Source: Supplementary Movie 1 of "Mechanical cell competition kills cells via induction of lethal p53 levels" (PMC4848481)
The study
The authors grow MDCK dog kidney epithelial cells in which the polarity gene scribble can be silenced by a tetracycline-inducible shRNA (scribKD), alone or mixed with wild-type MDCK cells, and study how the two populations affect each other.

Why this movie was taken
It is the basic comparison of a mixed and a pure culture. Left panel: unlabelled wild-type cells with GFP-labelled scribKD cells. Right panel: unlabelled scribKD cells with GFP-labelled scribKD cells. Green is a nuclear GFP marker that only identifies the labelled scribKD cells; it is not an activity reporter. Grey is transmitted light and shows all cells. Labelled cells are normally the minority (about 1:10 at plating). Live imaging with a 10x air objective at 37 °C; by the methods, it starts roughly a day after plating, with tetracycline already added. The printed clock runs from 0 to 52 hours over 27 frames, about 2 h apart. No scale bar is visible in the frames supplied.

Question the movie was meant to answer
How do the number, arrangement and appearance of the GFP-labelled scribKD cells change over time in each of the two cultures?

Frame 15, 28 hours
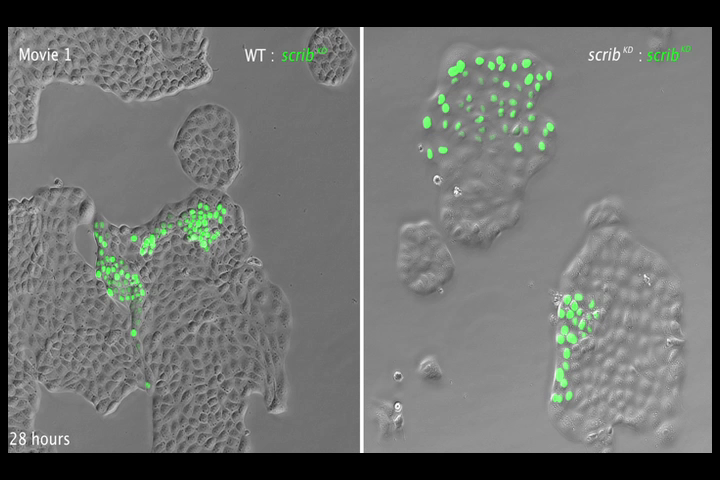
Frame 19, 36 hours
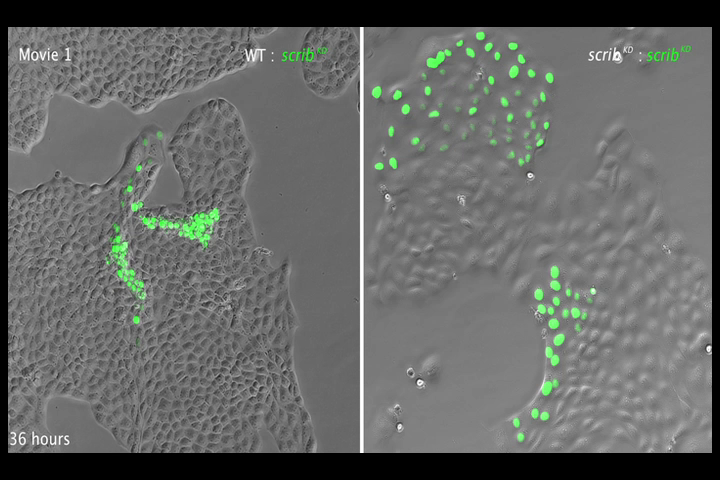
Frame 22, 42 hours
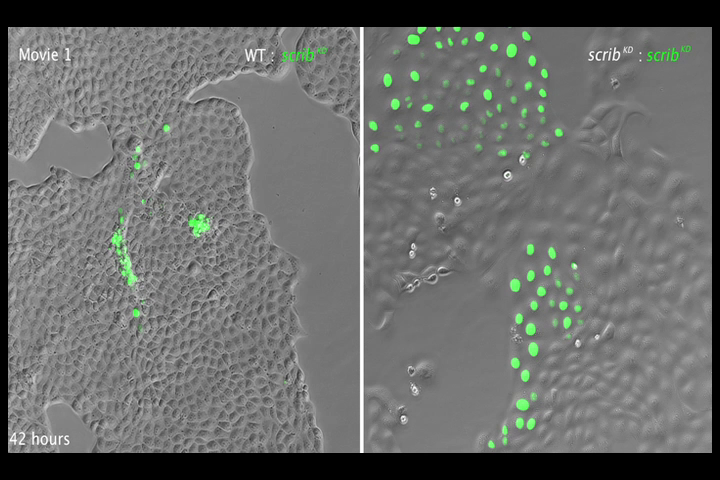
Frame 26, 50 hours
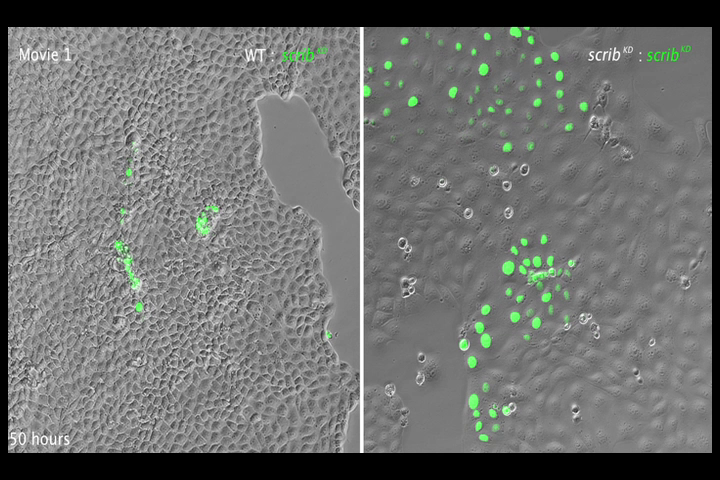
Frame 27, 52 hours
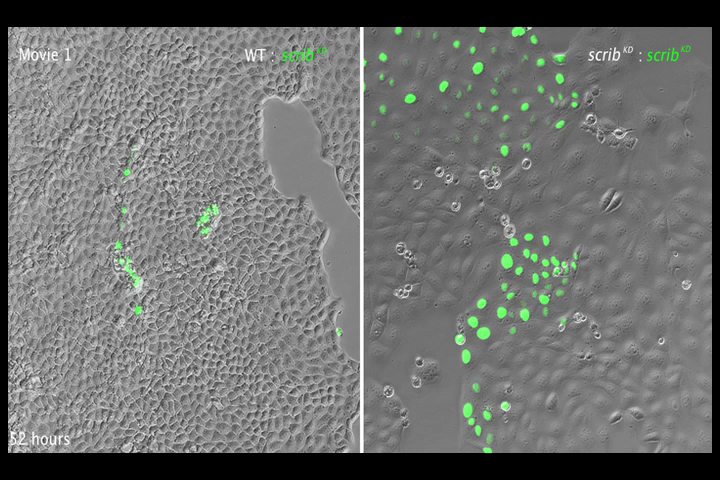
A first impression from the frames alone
The scribKD file vanishes as the last free gap beside it seals. In the frames, the file runs along a small pocket of open substrate at 36-40 h. The pocket shrinks, and in the single 40-42 h step both it and nearly all of the file's GFP disappear. The end cluster also falls to a knot. My inference is that a free margin kept these cells alive and that its loss triggered collapse, which would make confinement the switch and not duration of wild-type contact. The reverse order is equally possible: the strand detached and wild-type cells then closed over the vacated ground. The notes report the loss and the narrowing gap but do not treat the sealing as the possible trigger.

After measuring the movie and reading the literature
Losers drop field-wide as small gap closes
In one movie, a strand of scribble-depleted cells disappears in the same two-hour step in which a nearby gap in the wild-type sheet closes, but the other labelled patches shrink in that step too, and in one clone of a second movie most loss comes while the gap beside it is still open, so gap closure is not shown to be the trigger.

The tests that would decide this claim could not be run: faster imaging through closure, a death marker, and holding the gap open. There is one event, in one field, sampled every two hours.

Scribble-depleted MDCK cells that meet wild-type cells are herded into tight cords and lost. The first reader saw one cord vanish as a small patch of bare substrate beside it closed, and proposed that a free margin had kept it alive. The coincidence is real: the pocket shrinks from 36 h and has no measurable open area at 42 h, when the file's GFP reaches zero.

The local link is weak. Wild-type cells separate most of the file and the end cluster from the pocket, although a few labelled cells at its lower-left corner lie close to the edge. The file's GFP had about halved from 36 to 40 h, though cells may have left the measuring box. Above all, 4 of 4 main labelled parts fell in the same step. The mix dropped to 0.52 of its GFP area, against 0.88-1.11 in the 12 other steps; the pure culture did not fall.

That sharpness also counts against a simple gradual-crowding account. Background brightness jumps in the same frame, and the Methods mention media changes and discarded time points. One still suggests the clock is two hours off. Correcting for brightness leaves the halving, open area closes at a near-normal rate and dust is steady. Handling could have sharpened the drop, but this is not shown; phase-bright spots rose instead of falling.

Other movies give limited help. In Movie 8, one clone loses most of its GFP (2186 to 323 px) while the adjacent gap is still open, though that gap is shrinking, another closes soon after, and some cells leave the view. Movie 2 is ambiguous, since its steepest loss comes near enclosure. Movie 7 keeps open substrate nearby and does not test the idea. In Movie 1 itself, patches that last ten more hours still have larger gaps elsewhere in the field.

The source paper already concludes that full enclosure, and not contact alone, predicts elimination, with compaction as the cause. A later model of these cells makes death depend on local density. What is left is a near-simultaneous fall of separate patches, seen once and possibly sharpened by handling. I read closure and loss as two consequences of the same crowding; that cause is inferred.

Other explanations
(1) Sealing of this gap as main trigger: about 7%. For: same 2 h bin; a few labelled cells close to the pocket edge; Movie 2's steepest loss comes near enclosure. Against: 4 of 4 parts fall together, most of the file is separated from the pocket by wild-type cells, Movie 8 clone. (2) Strand leaves first and wild-type cells close over the ground: about 8%. Against: pocket already shrinking from 36 h; order within the step not visible. (3) Handling, such as medium exchange, removing loose GFP cells, as main cause of the step: about 10%; as a contributor on top of ordinary loss, about 30%. For: media changes every 2-3 days, brightness step, field-wide fall. Against: no unusual dust shift, pure culture GFP unchanged, left phase-bright spots rose 0 to 14. (4) Skipped time points here: included in the remainder, low. Open-area loss is near normal, but Methods say unfocused time points were discarded, and the '28 hrs' still resembles frame 14 (printed 26 h), so the clock is not fully reliable. (5) Display change alone: very unlikely; correction leaves the halving.

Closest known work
Nearest: PMC4848481 (source, opened): same cells and movie; full enclosure and compaction precede elimination. Left as new is only the single-step, field-wide fall and its coincidence with this gap, n=1. PMC8137148 (passages opened): MDCK wild-type versus Scrib experiments and model from sub-confluence, apoptosis depending on local density; passages read do not time single-gap closure. PMC8443275 (abstract only): corralling and compression eliminate wild-type human pluripotent cells beside variants. PMC9257086 (abstract only): model of squeezing out infected cells.

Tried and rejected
Display change as whole cause (corrected area still halves); long skipped interval (open-area loss near normal); debris wash-off (spots rose, a check, but the counter found almost none beforehand in the left panel, so it is weak). Stage shift by patch matching was too noisy to decide (right panel median dy -5 px at 42 h); only dust was usable. Movie 8 distances mix several gaps and were not used. Nucleus counts in clusters merge touching nuclei, so areas are used instead. Tests that could not be run: minutes-scale imaging, death marker, holding the gap open.

